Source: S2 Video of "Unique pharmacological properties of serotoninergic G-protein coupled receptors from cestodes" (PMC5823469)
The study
The authors clone serotonin-responsive G-protein coupled receptors from two tapeworms, Echinococcus granulosus and Mesocestoides corti, test them in cultured cells, and examine how serotonin-related compounds affect the movement of the larvae.

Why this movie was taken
It compares living E. granulosus protoscoleces (larvae from pig liver cysts, typed as E. canadensis G7) in RPMI medium alone (control) or in RPMI with 100 µM UCM2550. This compound activates the mammalian serotonin receptor 5-HT1A and is the non-fluorescent parent of the probe UCM120. Many larvae lie together in a round well of a U-shaped 96-well plate, filmed with a digital camera on an inverted light microscope. There is no fluorescent marker; larvae look dark on a bright yellowish field. The first and last frames show different groups of larvae, so the two conditions probably follow one another; which comes first is not certain. Recordings for analysis lasted 15 s each; no clock or scale bar is visible in these two frames.

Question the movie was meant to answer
Does UCM2550 change the movement of protoscoleces compared with medium alone, and if so, how?

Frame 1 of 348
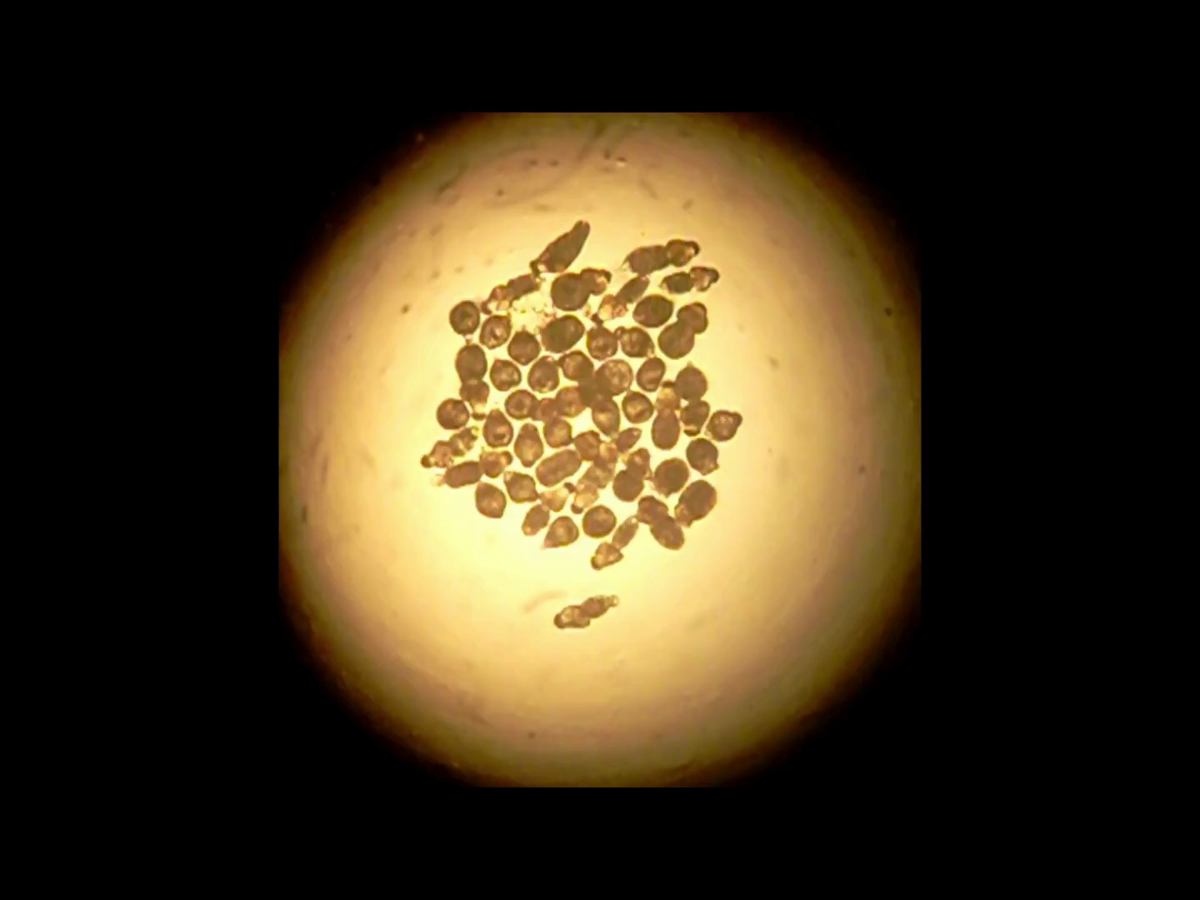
These are *Echinococcus* protoscoleces, each a tapeworm head already formed inside a cyst and able to become an adult in a dog's gut. The scolex, with four suckers and a hook-bearing rostellum, can be tucked into the hind body for protection or everted. Beneath a syncytial tegument, longitudinal muscle shortens the body and circular muscle narrows and lengthens it, working against soft parenchyma. In flatworms generally, serotonergic neurons in the head ganglia and nerve cords drive this muscle, and serotonin is usually excitatory, acting through G-protein coupled receptors. The experiment asks whether UCM2550, designed for a mammalian receptor, alters that drive; it could mimic serotonin, block it or act off target.

The group contains both postures. Many larvae are compact and round or oval, several with a paler centre or small pointed end, consistent with an invaginated scolex. Others, mostly at the group's edge, are elongated with a waist between two lobes, as expected when the scolex is everted from the hind body. A few paler larvae may be thinner or in poorer condition. Posture is not activity: an everted larva can be still, and a round one can contract. One frame therefore shows neither movement nor which treatment this is.

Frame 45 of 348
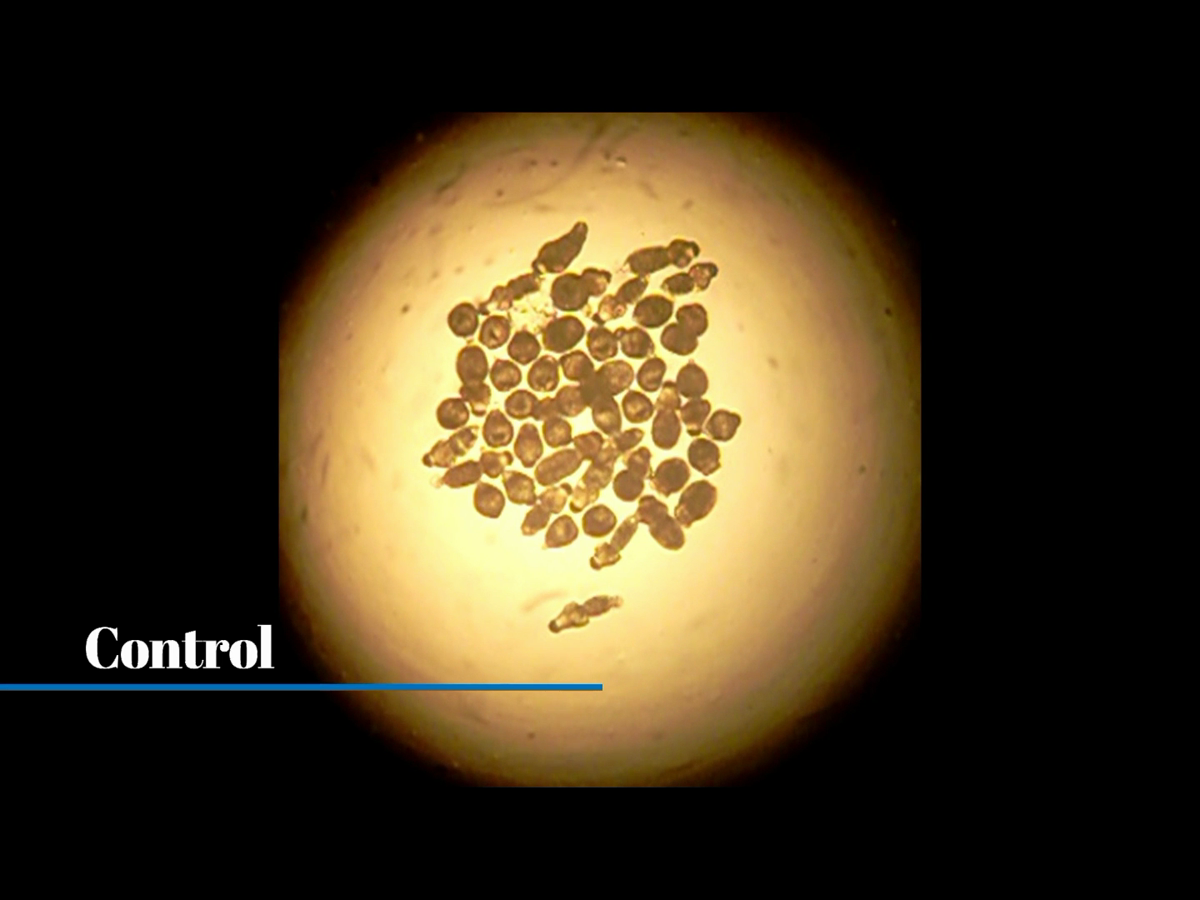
These larvae, now labelled as the control, move spontaneously in medium alone, so their neuromuscular system is active without added drug. The movement is local bending and reshaping rather than travel: the group keeps its arrangement. The isolated everted larva shows it best. It lengthens by about 14%, and its broad, blunt front lobe becomes more tapered, as expected if circular muscle squeezes the body while longitudinal muscle relaxes. A two-lobed larva at the group's far side pulls in and swings its larger lobe, and an everted larva at the side changes its head outline. The large elongated larva at the opposite edge, by contrast, keeps almost the same width and direction, so activity already differs between individuals.

Many compact larvae shift or change outline only slightly. An invaginated scolex may work inside the body with little visible displacement, and neighbours can also push one another passively. The larvae's own serotonin probably contributes to this baseline, but the movie cannot show that. It is the reference against which UCM2550 must be judged.

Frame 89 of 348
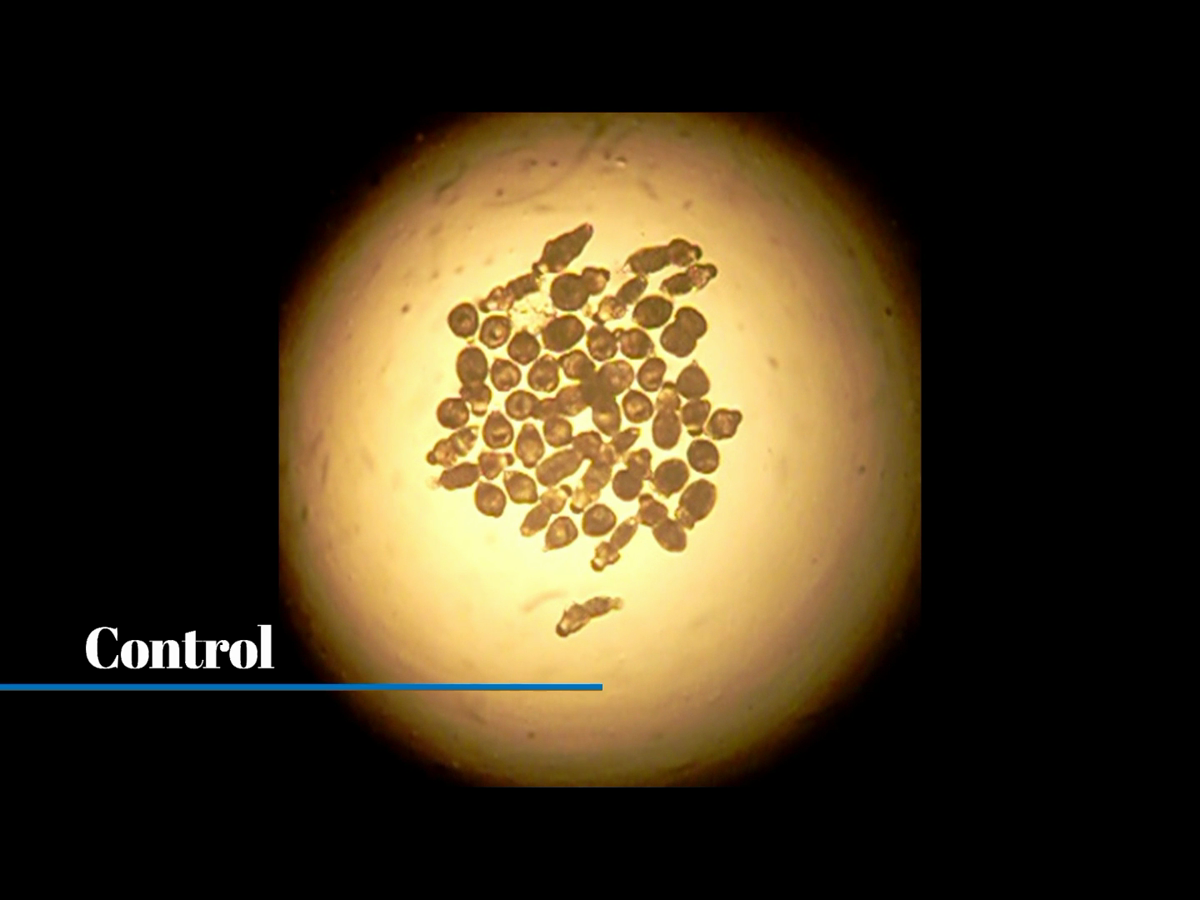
The control larvae keep cycling through small contractions and extensions, so the baseline is continuing, reversible muscle activity. The isolated everted larva now partly undoes its earlier stretch: it shortens by about 8% as its front lobe draws back toward the hind body and swings slightly, while the opposite end stays nearly put. Longitudinal muscle in the front is probably shortening against a relaxed or anchored rear. The large elongated larva across the group, quiet until now, swings its front sideways by about 10 degrees with little change in width, as expected if longitudinal muscle shortens on one side of the body. A two-lobed larva at the far side draws its lobes together, and a nearby everted larva straightens its head region. Neighbours therefore act differently at the same time, as expected if each larva's own nervous system sets its rhythm.

Some compact larvae are active too. One rounded larva at the group's edge, which already carried a small point, tapers slightly toward it, perhaps by local muscle squeezing, but no full eversion follows. Most others barely change, and none travels. Control motility is thus modest and uneven between individuals, so drug effects need comparison across the whole group.

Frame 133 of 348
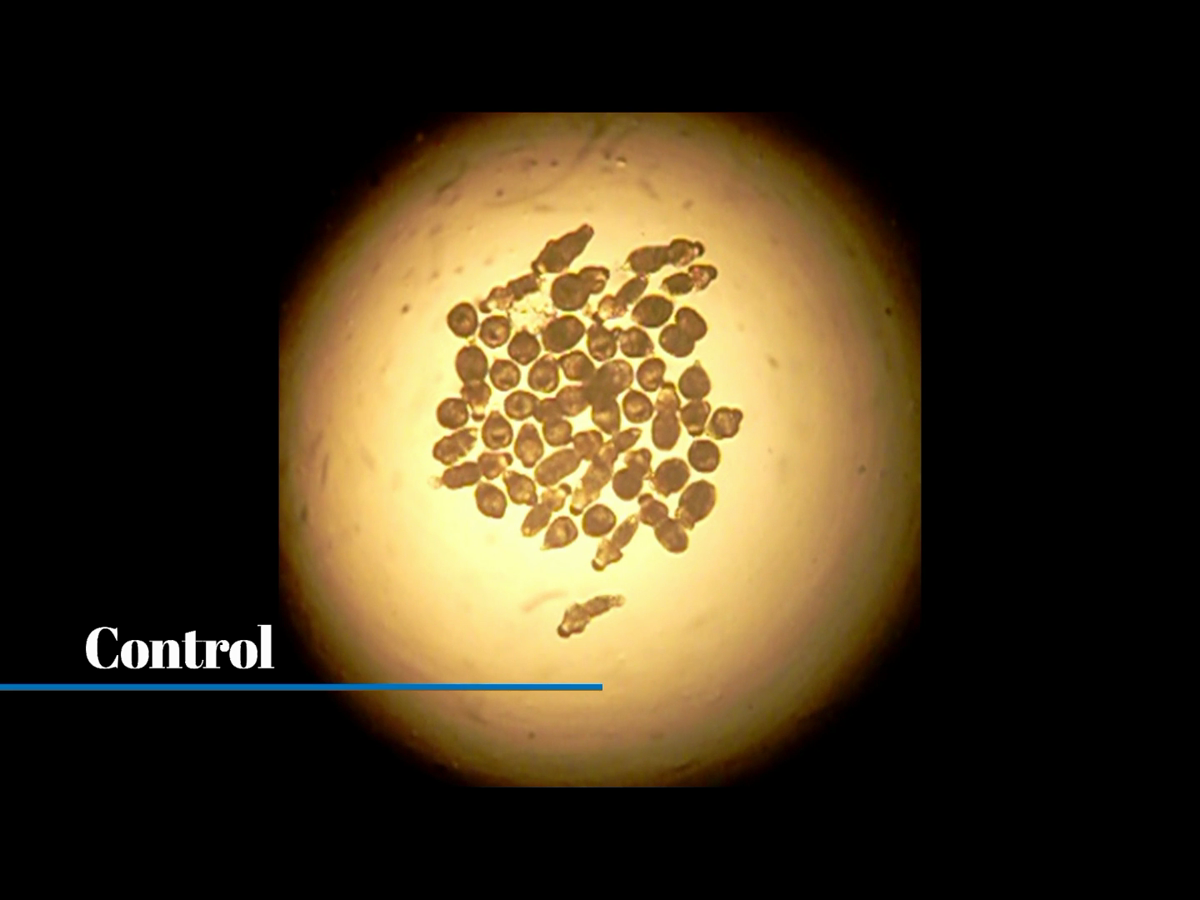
The control larvae continue their contract-and-extend cycle, and shortening is now the clearest phase. The everted larva at the side of the group, stretched out at the start, draws its head end back by roughly a fifth of its length until head and hind body form one short, stout shape. Most of this happens in the first 20 frames or so, then slows. Longitudinal muscle is probably contracting along most of its length while circular muscle relaxes. The scolex need not have been tucked in, since simple shortening would look the same. The large elongated larva straightens a little and then bends again, keeping its front only slightly thicker, so its swing is reversible rather than a lasting change of posture.

An everted larva at the group's edge, nearest the isolated larva, smooths out its waist. The isolated larva, the most active earlier, only adjusts its front lobe slightly, suggesting that individuals alternate between active and quieter spells. Most compact larvae barely change.

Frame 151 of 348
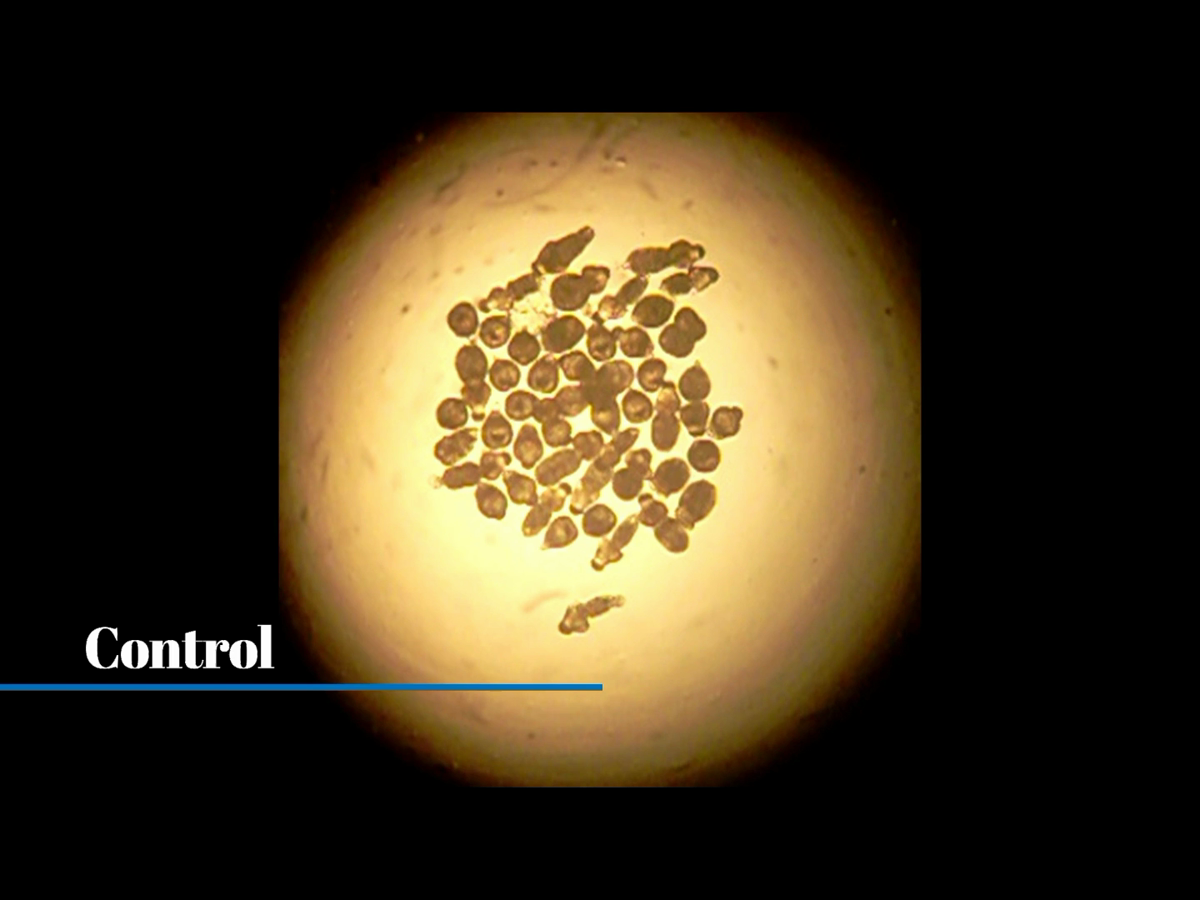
The control larvae keep up the same low-level muscle activity, with small changes confined to a few everted individuals. The large elongated larva at the far edge of the group leans its front a little further over and slims it by nearly 10% just behind the tip, while the body behind stays broad. Circular muscle is probably squeezing the front as longitudinal muscle there relaxes, combined with one-sided longitudinal shortening that bends it. The isolated larva does the reverse, with its front lobe becoming about 10% broader and slightly shorter while its rear stays in place, so the two remain out of phase.

A small everted larva near the large one also reshapes its head end, perhaps by turning the scolex or working its suckers or rostellum, which are too small to resolve here. Most compact larvae hold their outlines, and none clearly everts or travels. Quiet larvae are therefore part of the untreated baseline, and stillness in a few individuals would not by itself indicate a drug effect.

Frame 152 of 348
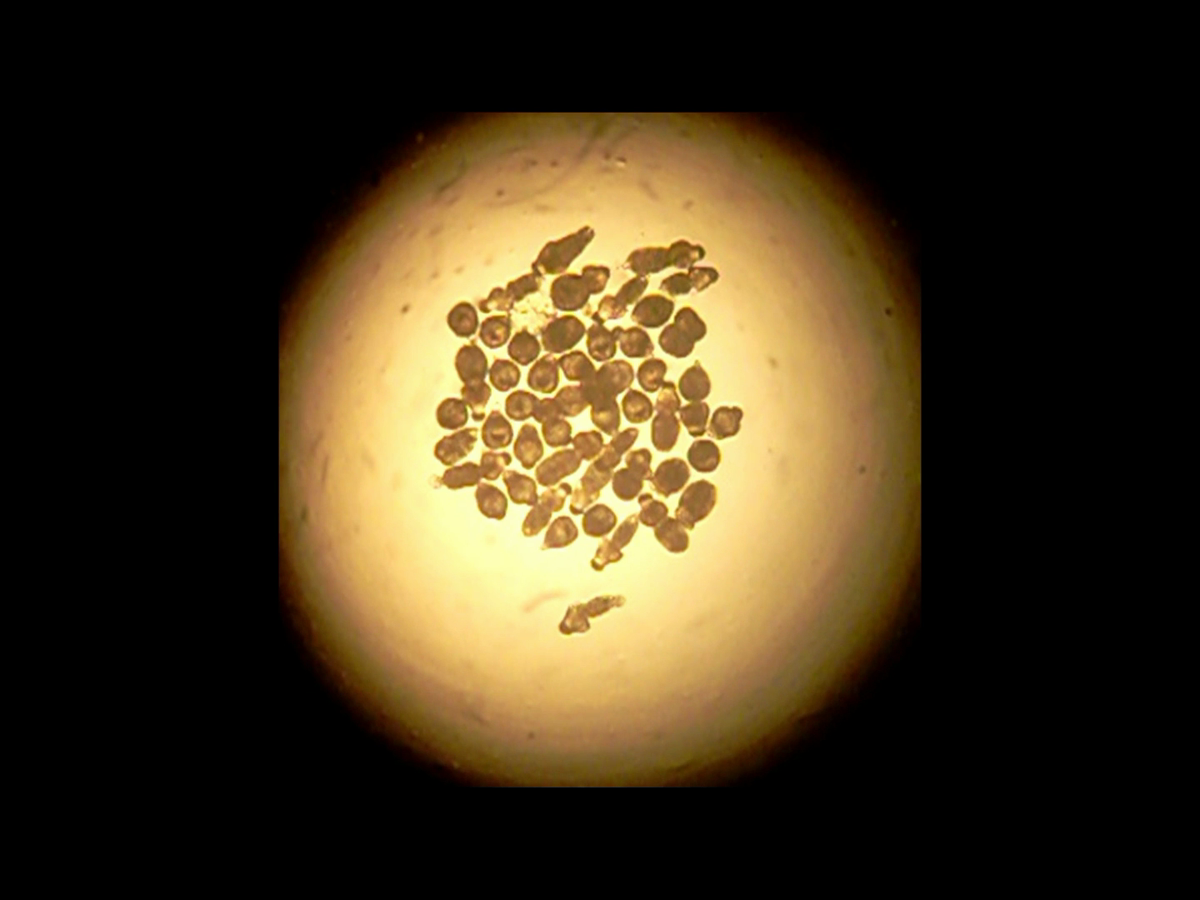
The larvae show no clear contraction, extension or eversion over this single-frame step. The same individuals keep the same places and postures: the large elongated larva still holds its narrowed neck, and the isolated larva keeps its shortened front lobe. That fits the pace seen so far, in which muscle reshapes these bodies over tens of frames rather than as fast twitches, so stillness across one frame says nothing about paralysis or drug action.

The "Control" label has gone, but the group is unchanged, so these are still the untreated larvae and UCM2550 has not yet entered the comparison.

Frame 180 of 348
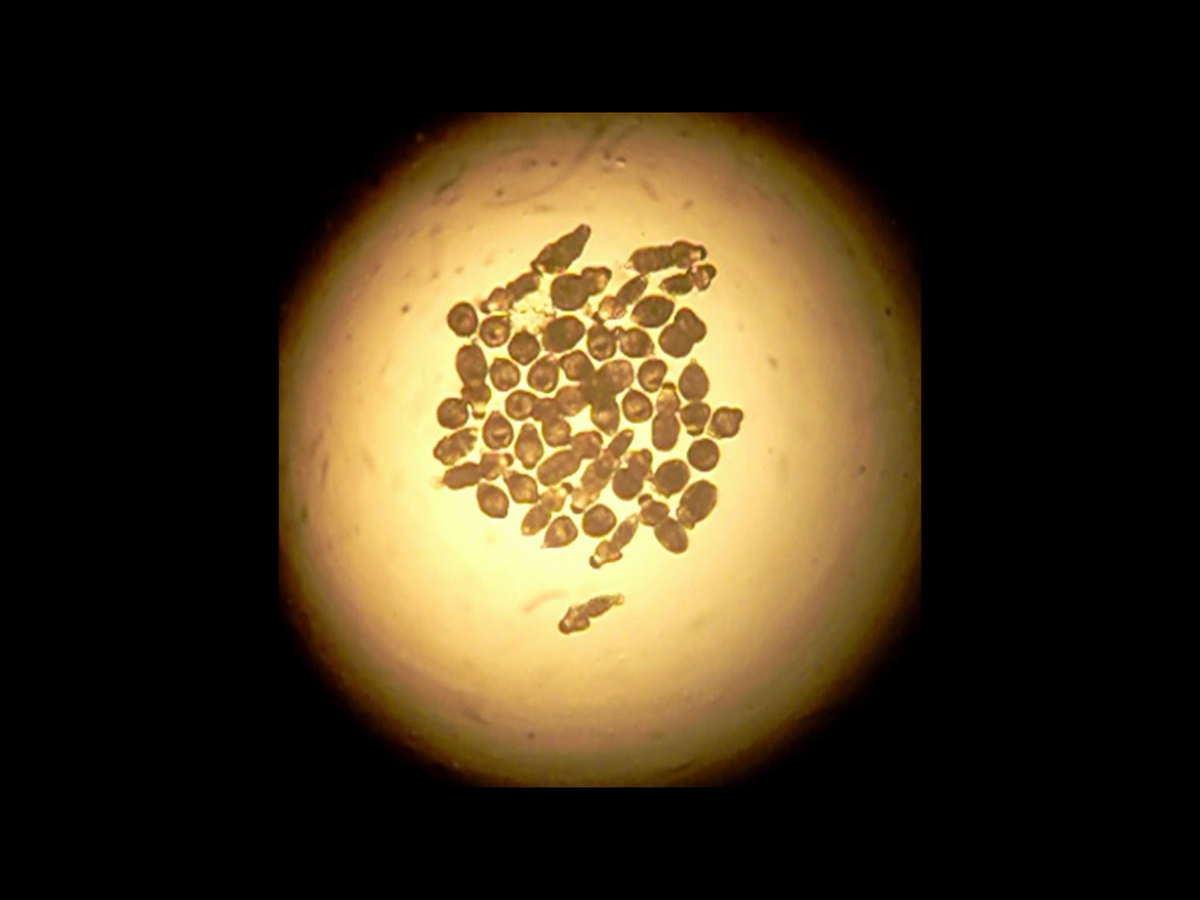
The untreated larvae continue their slow, reversible reshaping, with muscle still working in individual bodies. The large elongated larva swings its front back by about 9 degrees, and the region it had slimmed becomes slightly thicker again. Having bent over, partly straightened, bent again and now straightened, it gives the clearest evidence of repeated cycling, probably as longitudinal muscle on its two sides alternates and circular muscle at the front relaxes. The isolated larva does the opposite in width: its stout front lobe slims slightly, while its rear tip hardly moves.

Near the large larva, the small everted one turns and reshapes its head end again. At the group's far edge, the rounded larva with the small point stretches from a nearly round to an oval outline, so a compact larva can also lengthen, and a slim larva in the middle of the group swings more upright. Most compact larvae stay nearly still and none travels, so the control baseline remains sparse, local and unsynchronised.

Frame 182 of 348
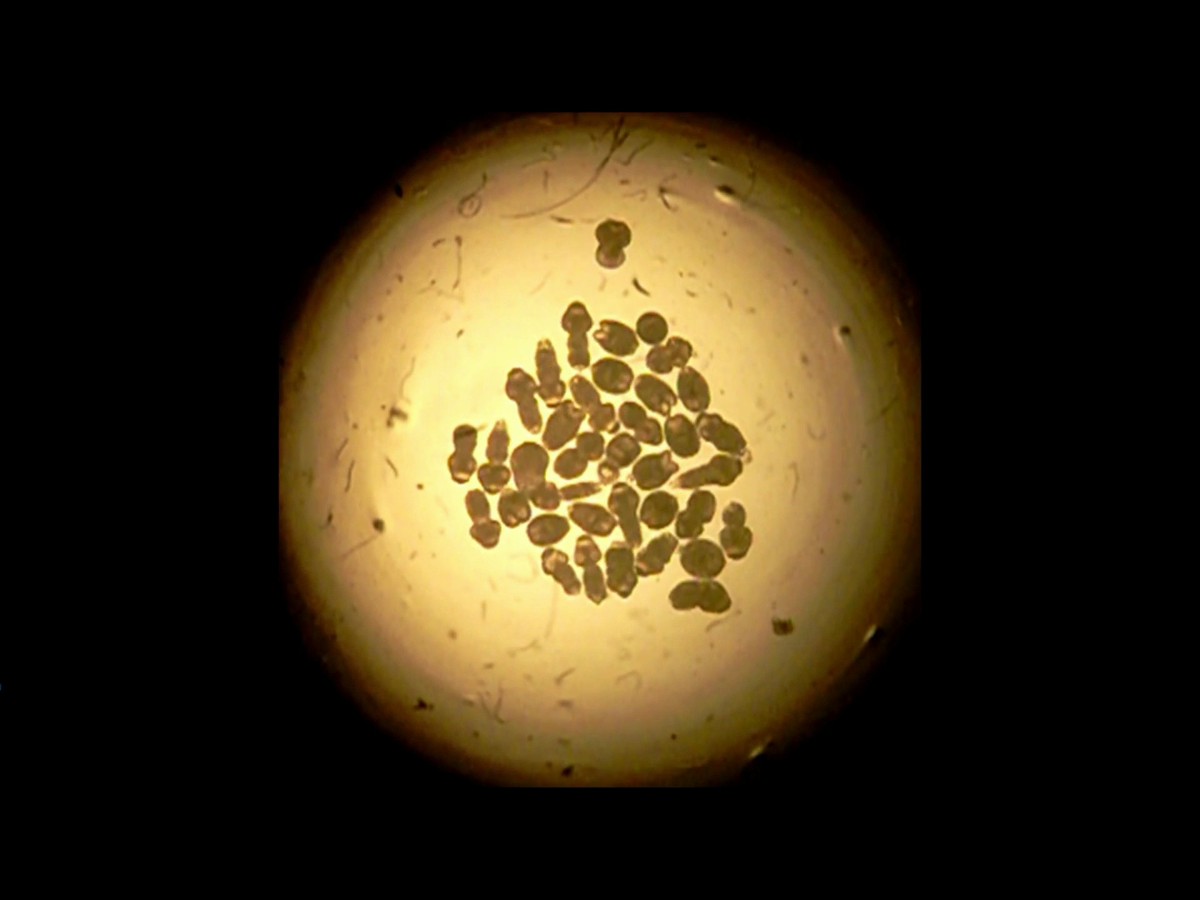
The film now switches to a different set of protoscoleces, so the change of shapes and positions is not a response by the control larvae. As the control came first, these are probably the larvae in UCM2550, though no label confirms it yet. Many are everted, with a waist between scolex and hind body, while others are oval, some with a pale notch or tip that may mark a tucked-in scolex. Several have tapered ends, including one elongated larva at the group's side. This mix could reflect the drug or simply which larvae were sampled; a single posture cannot show whether their muscle is active, overstimulated or paralysed.

In the last control frame before the switch, larvae all over the group jump to new outlines at once: a small everted one stretches its head into a narrow tip, and the shortened one at the side is extended again. So sudden a change across unsynchronised larvae almost certainly means that footage was skipped, not that muscle twitched. It still shows that the side larva's shortening was reversible.

